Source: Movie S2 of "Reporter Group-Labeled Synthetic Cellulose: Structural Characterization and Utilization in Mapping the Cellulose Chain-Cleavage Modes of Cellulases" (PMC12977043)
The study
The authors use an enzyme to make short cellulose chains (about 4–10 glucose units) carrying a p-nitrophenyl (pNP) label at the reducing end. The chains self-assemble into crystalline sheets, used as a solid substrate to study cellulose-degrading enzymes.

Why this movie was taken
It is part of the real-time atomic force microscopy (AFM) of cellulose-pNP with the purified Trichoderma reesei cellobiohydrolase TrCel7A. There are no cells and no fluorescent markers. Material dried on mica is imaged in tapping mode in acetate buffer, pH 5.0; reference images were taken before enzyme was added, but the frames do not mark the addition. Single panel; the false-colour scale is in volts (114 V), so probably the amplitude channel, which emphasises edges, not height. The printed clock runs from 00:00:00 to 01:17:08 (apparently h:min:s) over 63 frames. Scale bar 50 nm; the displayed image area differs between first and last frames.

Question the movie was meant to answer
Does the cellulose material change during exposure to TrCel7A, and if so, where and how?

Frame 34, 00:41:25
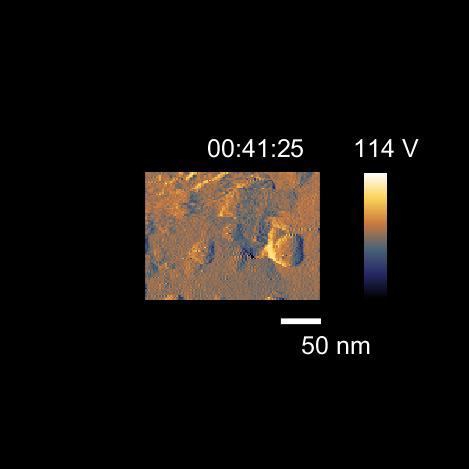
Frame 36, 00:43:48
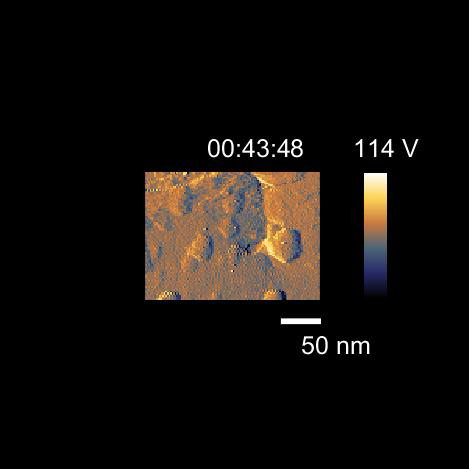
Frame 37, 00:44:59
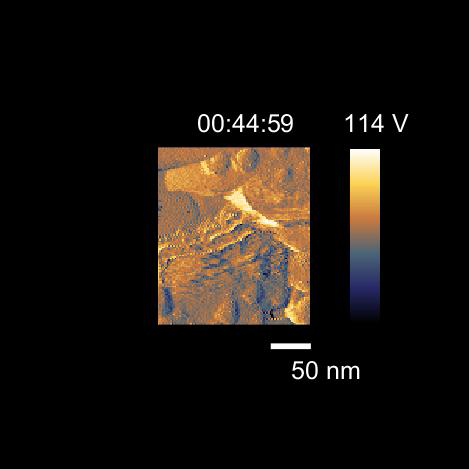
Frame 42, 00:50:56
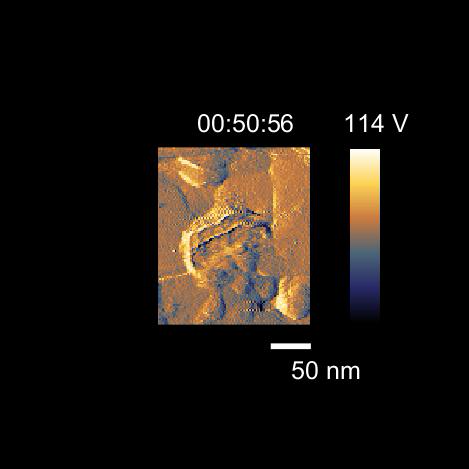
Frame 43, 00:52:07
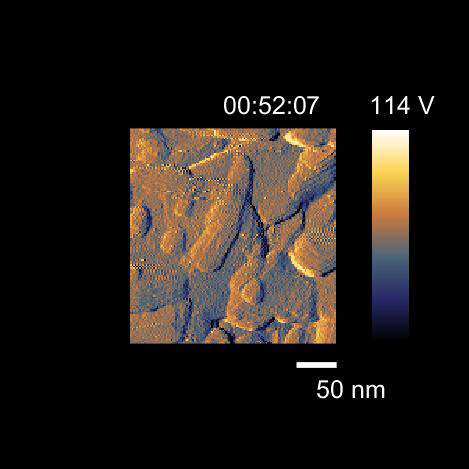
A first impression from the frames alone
Several stacked layers retreat together as a bundled front instead of terrace by terrace. Seen: after the cover comes off, the nested ridges keep running side by side and close at a common, strong rounded rim as the stack shortens from at least 155 to about 113 nm; the terraces do not visibly widen at the front. The retreat slows over successive scans. Inference: if each lamella were attacked independently, the top or most accessible layers should recede faster and spread the steps apart. Joint retreat points to layers that are mechanically or structurally coupled, to a slowest bottom layer that others catch up with (step bunching), or to a curled, lifted multilayer edge being trimmed by the tip. The notes report the retreat but not the joint motion of the layers.

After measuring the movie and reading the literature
One layered cellulose stack shortens, then disappears
In the one stack seen (1 of 1 events), one end drew back about 30 nm in five minutes while its nested edges stayed close or drew closer, and the whole stack was gone two scans after the clip ends; whether enzyme or microscope tip removed it is untested.

What is missing comes first: there is no height channel and no enzyme-free AFM movie, so the number of layers and the cause of removal cannot be tested here. The evidence is one stack, two contours and five scans.

The clip is cut from Movie S1. Main frames 37-42 match S1 frames 91-96, which S1 dates at 01:52-01:58; the clock printed on this clip is therefore not elapsed time.

The retreat is real. After drift removal the left outer edge moves 27-30 nm over scans 93-97, in unequal steps of about 7, 16, 4 and 0 nm. The middle and right end shift 0-3 pixels while the rim moves about 20, so the stack is shortened and not carried along. The rim lies at the image border earlier, so the starting length is unknown, and the reported steady slowing is not supported.

Do the layers go together? The contours do not spread. My first tracing gave a nearly constant edge gap, 20.7 to 18.1 nm. Varying the tracing in 36 ways, both gap measures end smaller than they start every time, though by more than 5 nm in only 12 (edge) and 27 (peak) of 36. These settings share pixels and one scan is unreliable. The safest statement is that the front holds or closes up; it does not fan out. A control for feedback overshoot failed to discriminate, so the inner line rests on its visible continuity with a fixed ridge.

Two scans after the clip the stack is absent, following jagged streaks at its lower side. A ribbon nearby bows as a block in the same minutes. The right-hand contours of another nested stack did not retreat over scans 93-96, after which tracking failed. The authors ascribe streaks to sheets moved by the tip.

The source paper already reports edge-first, directional loss, tip-displaced sheets and a probable double sheet removed as one, and sketches horizontal degradation of upright layers. Its enzyme-free bulk control shows no continuing release of soluble pNP, which does not test tip damage. Other papers opened describe fibril or layer-by-layer ablation. What remains new is the spacing measurement in a single stack.

I favour enzyme erosion plus tip removal (about 45 percent) over tip alone (30 percent); both are inference. Height data for S1 93-97 and an enzyme-free, freshly uncovered stack would decide.

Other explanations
Tip trimming or dragging alone: 30 percent. For: jerky loss, streaks and disappearance, ribbon displaced as a block in the same minutes, cover sheet lost between S1 91 and 92. Against: the body does not translate.
Coupled layers eroded jointly by enzyme at constant spacing: 7 percent. For: first edge-gap series 20.7-18.1 nm. Against: both gaps smaller at the end in 36 of 36 settings.
Outer contour catching a slower inner one (bunching by enzyme alone): 10 percent. For: outer 27-33 nm versus inner 23-26 nm. Against: the difference is a few nm, scan 95 is unreliable, one event.
Feedback overshoot making the inner line: 5 percent. Control up-steps dip in 17 percent of 791 profiles, rim in 25 percent of 20: the test does not separate them. Against: the line runs into the fixed oblique ridge (by eye).
Curling or rolling of the end: 3 percent, not tested.

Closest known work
Nearest: PMC12977043, the source (opened). Same: directional edge loss, a probable double sheet lost together, tip displacement. Left as new: a spacing measurement of two contours in one stack.
PMC8576811 (passages opened): dispersed cellulases ablate surface fibrils directionally; an unstable fibre is torn away. Differs: native fibrils, sequential removal.
PMC13010264 (passages opened): layer-by-layer ablation, thinning and shortening of nanodomains. Differs: bacterial cellulose, no joint front.
PMC5638905 (passages opened): nothing relevant returned.
PMC4828794 (abstract only): CBH I peels microfibrils.
Five searches on cellulase AFM or layered fronts returned no joint multilayer front in titles and abstracts.

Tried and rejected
S2 clock as elapsed time: rejected for clip 4; other clips not matched, the batch job printed nothing. Search at the same clock time failed. First inner-contour finder had few valid rows, replaced by path tracing. Pseudo-height from amplitude: baseline drift, not used. Overshoot control: did not discriminate. A one-template rim match gave 5, 18, 20, 21 px with vertical slips of 3-6 px, used only as support. Claim of constant spacing from my first tracing: withdrawn after a check. Claim that the comparison stack shows no retreat over scans 92-100: narrowed to right-hand contours, scans 93-96.

